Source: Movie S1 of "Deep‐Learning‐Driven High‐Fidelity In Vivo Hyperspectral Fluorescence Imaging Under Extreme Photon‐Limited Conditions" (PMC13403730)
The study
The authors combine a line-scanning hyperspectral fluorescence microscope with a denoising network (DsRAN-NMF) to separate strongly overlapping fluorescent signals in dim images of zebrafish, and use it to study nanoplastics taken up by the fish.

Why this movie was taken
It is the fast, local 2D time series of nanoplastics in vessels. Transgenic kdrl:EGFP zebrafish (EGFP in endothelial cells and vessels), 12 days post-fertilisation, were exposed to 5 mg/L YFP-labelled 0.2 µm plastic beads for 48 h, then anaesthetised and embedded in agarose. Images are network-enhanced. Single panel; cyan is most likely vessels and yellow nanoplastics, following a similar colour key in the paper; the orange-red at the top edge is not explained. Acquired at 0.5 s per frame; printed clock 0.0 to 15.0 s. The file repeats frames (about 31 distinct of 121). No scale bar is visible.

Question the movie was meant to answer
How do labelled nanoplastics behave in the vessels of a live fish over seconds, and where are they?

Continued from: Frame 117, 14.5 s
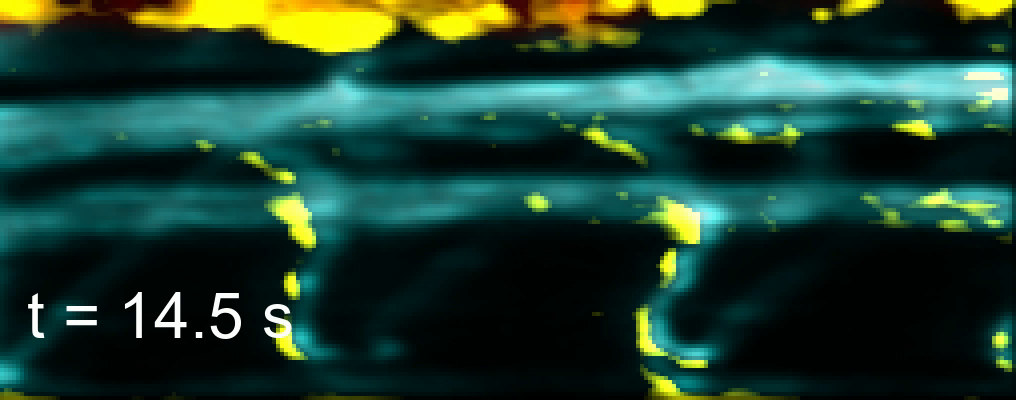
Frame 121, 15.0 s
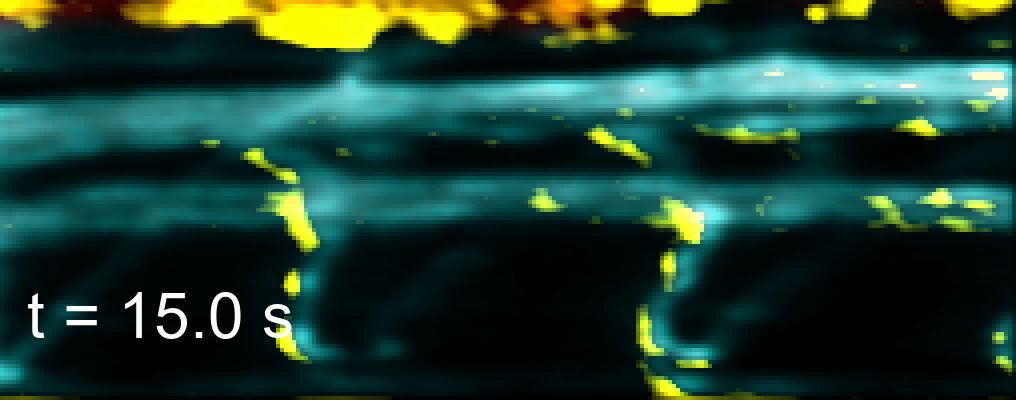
The trunk settles back at 15.0 s, and the nanoplastic deposits end the series where they began. The vein and the gut-side signal both return close to their earlier positions, reversing the opposite shifts of 14.5 s. The oblique strand at the second segmental level and the axial patch between the branches return with the vein, while deposits farther out along the branches barely move. Material that rides out and back with the tissue favours attachment to tissue over suspension in flowing blood. Gut contraction or a twitch could drive this, and its single out-and-back course does not resemble regular vessel pulsation.

The outlines still fluctuate. The second junction patch becomes more ragged as the endothelium around it is imaged slightly dimmer, the far cluster's near lobe consolidates as its surroundings brighten, and the joined deposits around the bend separate again, so that 14.5 s link is weak evidence for a continuous coating. New pale points lie along the vein's strongest kdrl:EGFP signal, where unmixing remains doubtful.

The series therefore supports retention over seconds. It tracks no bead downstream, and it cannot distinguish wall, perivascular, lymphatic or intracellular sites, or exclude fast single beads.

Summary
The heart drives blood through the larva's axial and segmental vessels, which the kdrl:EGFP endothelium outlines. After 48 h of exposure, nanoplastic signal is already present at 0.0 s. It sits at two segmental-vessel junctions, in broken strings along the branches, in oblique strands between the axial vessels, and in patches along those vessels.

These deposits remain at the same sites through 15.0 s, although blood, if flowing normally, would have passed many times over: in other studies, aortic blood cells of 6-day larvae peak at about 300–500 µm/s (PMC9251365). This suggests attachment to tissue or uptake by cells. The larger patches are probably aggregates or bead-loaded cells. At 14.5 s the vein slides along the body while the gut-side signal shifts the opposite way, and both return by 15.0 s; nearby deposits move out and back with the vein, which also favours attachment.

Deposit edges change reversibly, mostly with the imaging. Bands in which endothelial EGFP is about a tenth dimmer cross both vessels and branches together, in a pattern repeating every 5.5 s. Most deposits shrink when a band lies over them and refill when it leaves. The first junction patch, for example, thins at 1.5, 7.0 and 12.5 s. The bands are too widespread and regular for blood, and probably reflect scanning or excitation. No net bead gain or loss is established.

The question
The movie answers the question partly. On where nanoplastics are, it shows most signal beside or overlapping the endothelium, concentrated at segmental junctions and branches. It does not establish whether beads are inside the lumen, on the wall, in perivascular or lymphatic spaces, or inside cells. On behaviour, it clearly shows persistent deposits. The authors present it as flow dynamics, but transport is not demonstrated. The specks at 5.0 s are the best candidates, yet none can be followed downstream, and two recur at sites occupied earlier. Clumps creeping along the axial vessel at a fraction of normal blood speed would have been seen. Half-second sampling would miss fast single beads, and denoising may create or remove faint specks. Bead identity also rests on unmixing: in another study of younger larvae bathed in polystyrene beads, 50 nm but not 100 nm beads were seen in vessels (PMC9505408). The findings therefore support retention without excluding circulation.

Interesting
1. Deposits lie on the same side of both segmental branches, at a similar distance, and the junctions and strands are offset the same way. Beads could occupy macrophages, perivascular space or lymphatics; a shared offset also fits channel misregistration, and pigment-cell autofluorescence could look similar. The offset is clear, its cause uncertain. Unexposed siblings, registration controls, and macrophage and lymphatic reporters imaged in 3D would separate these explanations.

2. The pattern of oblique strand, junction patch and beaded string repeats at two segmental levels, beside an endothelial path that crosses the presumed aorta to the vein. At the first level the strand joins its junction patch repeatedly, including at 0.0, 4.0, 7.5, 10.0, 11.5 and 13.5 s. Material may therefore be retained along segmental veins. Confidence is moderate for the repetition, low for the mechanism. Surveying more segments and fish, with flow mapped by high-speed imaging and arteries and veins identified, would test it.

3. Pale overlap recurs within the presumed vein's strongest EGFP signal, and the point near the second branch comes and goes with EGFP brightness. In zebrafish embryos, caudal-vein endothelial cells scavenge some nanoparticles through Stabilin-2 (PMC9665412), so uptake is possible, but incomplete YFP–EGFP separation is more likely. Confidence in uptake is low. EGFP-only and bead-only controls, spectrally distant beads and stabilin-2 mutants would help.

